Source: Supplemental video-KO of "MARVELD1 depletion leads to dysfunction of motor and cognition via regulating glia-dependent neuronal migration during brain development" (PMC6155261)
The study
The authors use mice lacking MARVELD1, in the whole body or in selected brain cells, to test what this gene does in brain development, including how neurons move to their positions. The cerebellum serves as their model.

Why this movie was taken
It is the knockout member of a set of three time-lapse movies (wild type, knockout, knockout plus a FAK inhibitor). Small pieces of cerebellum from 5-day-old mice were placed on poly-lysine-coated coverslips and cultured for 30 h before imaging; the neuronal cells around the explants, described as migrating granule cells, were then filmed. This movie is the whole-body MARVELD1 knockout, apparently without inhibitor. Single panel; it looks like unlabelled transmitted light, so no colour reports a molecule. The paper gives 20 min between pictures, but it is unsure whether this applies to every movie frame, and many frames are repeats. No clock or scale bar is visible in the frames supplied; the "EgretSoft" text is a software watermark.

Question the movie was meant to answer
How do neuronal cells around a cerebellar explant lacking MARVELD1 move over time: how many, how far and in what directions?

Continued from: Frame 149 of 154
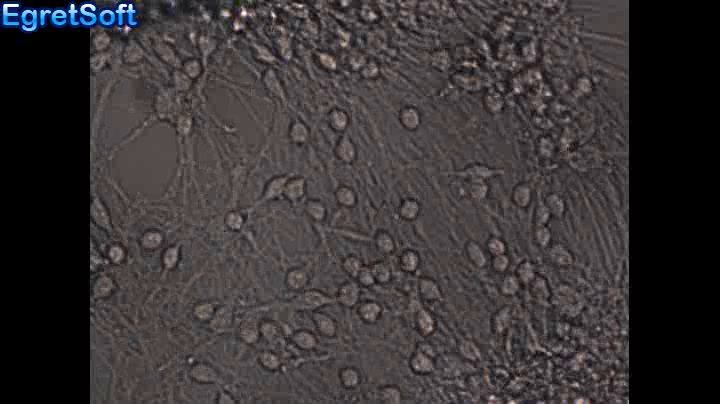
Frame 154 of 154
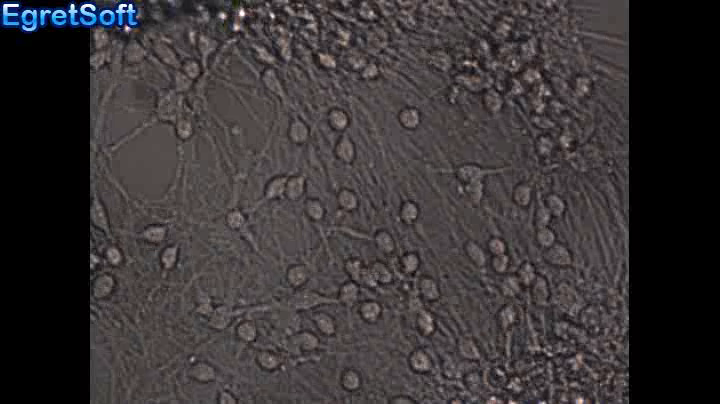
Knockout granule cells end the movie as they spent most of it, reshaping more than travelling, with one real picture change here. The sideways mover below the upper explant shifts less than half a cell length: its flat spindle becomes a compact, angular body with a long process still at each end, probably paused with both directions open. Its neighbour turns pale and irregular, either spreading or slipping partly beneath it.

In the outer mat, a round soma tapers almost in place, consistent with renewed polarity. Beside the lower explant, the irregular body becomes a clear oval with a process reaching toward the tissue, so degeneration is unlikely there. At the lower margin, one soma shrinks to a small, irregular body and another is lost, through flattening, death or defocus.

Without MARVELD1, these cells can polarize, move their somata and reverse. Most stay near their starting places, but at least two, the lower-margin runner and this sideways mover, covered about nine cell lengths in one general direction, with long pauses between steps. Whether that is more or less than normal, and whether FAK contributes, needs matched companion movies.

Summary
Granule cells migrate by polarizing, extending a leading process and then pulling the nucleus forward while adhesions turn over. In this knockout culture those steps came in bursts: a mover often paused and reshaped before its next step, as granule cells also do elsewhere [PMC5483635]. The movie holds 32 distinct pictures, about 10 h if each is 20 min apart, but that interval is uncertain, so I use frame numbers.

Outgrowth was already advanced at frame 1. Through frame 49, one cell slid down the fascicle from the upper explant while another climbed it the opposite way; they met near frame 29 and passed. From frames 19–29 to 114–121, a lower-margin cell travelled toward the lower explant, keeping its heading through several pauses until it disappeared. Over about the same period, another cell left the upper explant's edge, slipped past two neighbours, turned sideways (104–133), then reversed twice (139, 149) and ended with a process at each end. Most other somata changed shape reversibly but travelled little, and no mitosis was visible.

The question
This movie answers the question partly. Of about 40 somata I followed, roughly four in five stayed within one and a half cell lengths. About half a dozen clearly went farther: two made net journeys of about nine cell lengths, the fascicle descender about six before it spread, another cell below the branched cell about five, and a few others two to four. Single steps reached about two cell lengths, but in most pictures even these cells moved less than half a length. Directions were mixed: away from the upper explant, toward it, sideways, toward the lower explant, and back along the same track (139, 149). Uncertain timing, no scale bar, ambiguous identities and focus changes prevent reliable speeds. In the single wild-type field, 25 tracked somata stayed within about half a diameter of their relative positions, and with the FAK inhibitor only about three of 23 shifted by one to two diameters. These fields therefore give no sign that the knockout moves less, and suggest it may move more. One field each, with unmatched magnification and uncertain timing, cannot establish an effect of MARVELD1 or FAK.

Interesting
1. One soma kept a general heading for about nine cell lengths, then shuttled between opposite processes (frames 133–154). Retaining both ends may let traction switch quickly and cancel progress. Basket and stellate cells also sometimes reverse in the cerebellum [PMC5483635], so this could be an interneuron. I am confident of the reversals, less so of mechanism or identity. Label cell type, centrosome, actin and focal adhesions, and compare reversal rates with wild type.

2. The branched, probably glial cell repeatedly exchanged long arms for short spikes (frames 1, 49, 97) and moved about two cell lengths toward the fascicle, while the climbing soma crept on until it lay against it. It may tension fibres or attract neurons. The remodelling is clear; identity and influence are guesses. Label glial and neuronal markers, then ablate the cell or mix genotypes.

3. Contact had different outcomes: some somata slid past each other (frames 39, 79), while one mid-field pair stayed together from about frame 49 to 154. Cells may differ in adhesion or maturity. I am moderately sure of the difference. Track sparsely labelled cells, stain for cadherins and maturation markers, and perturb adhesion.

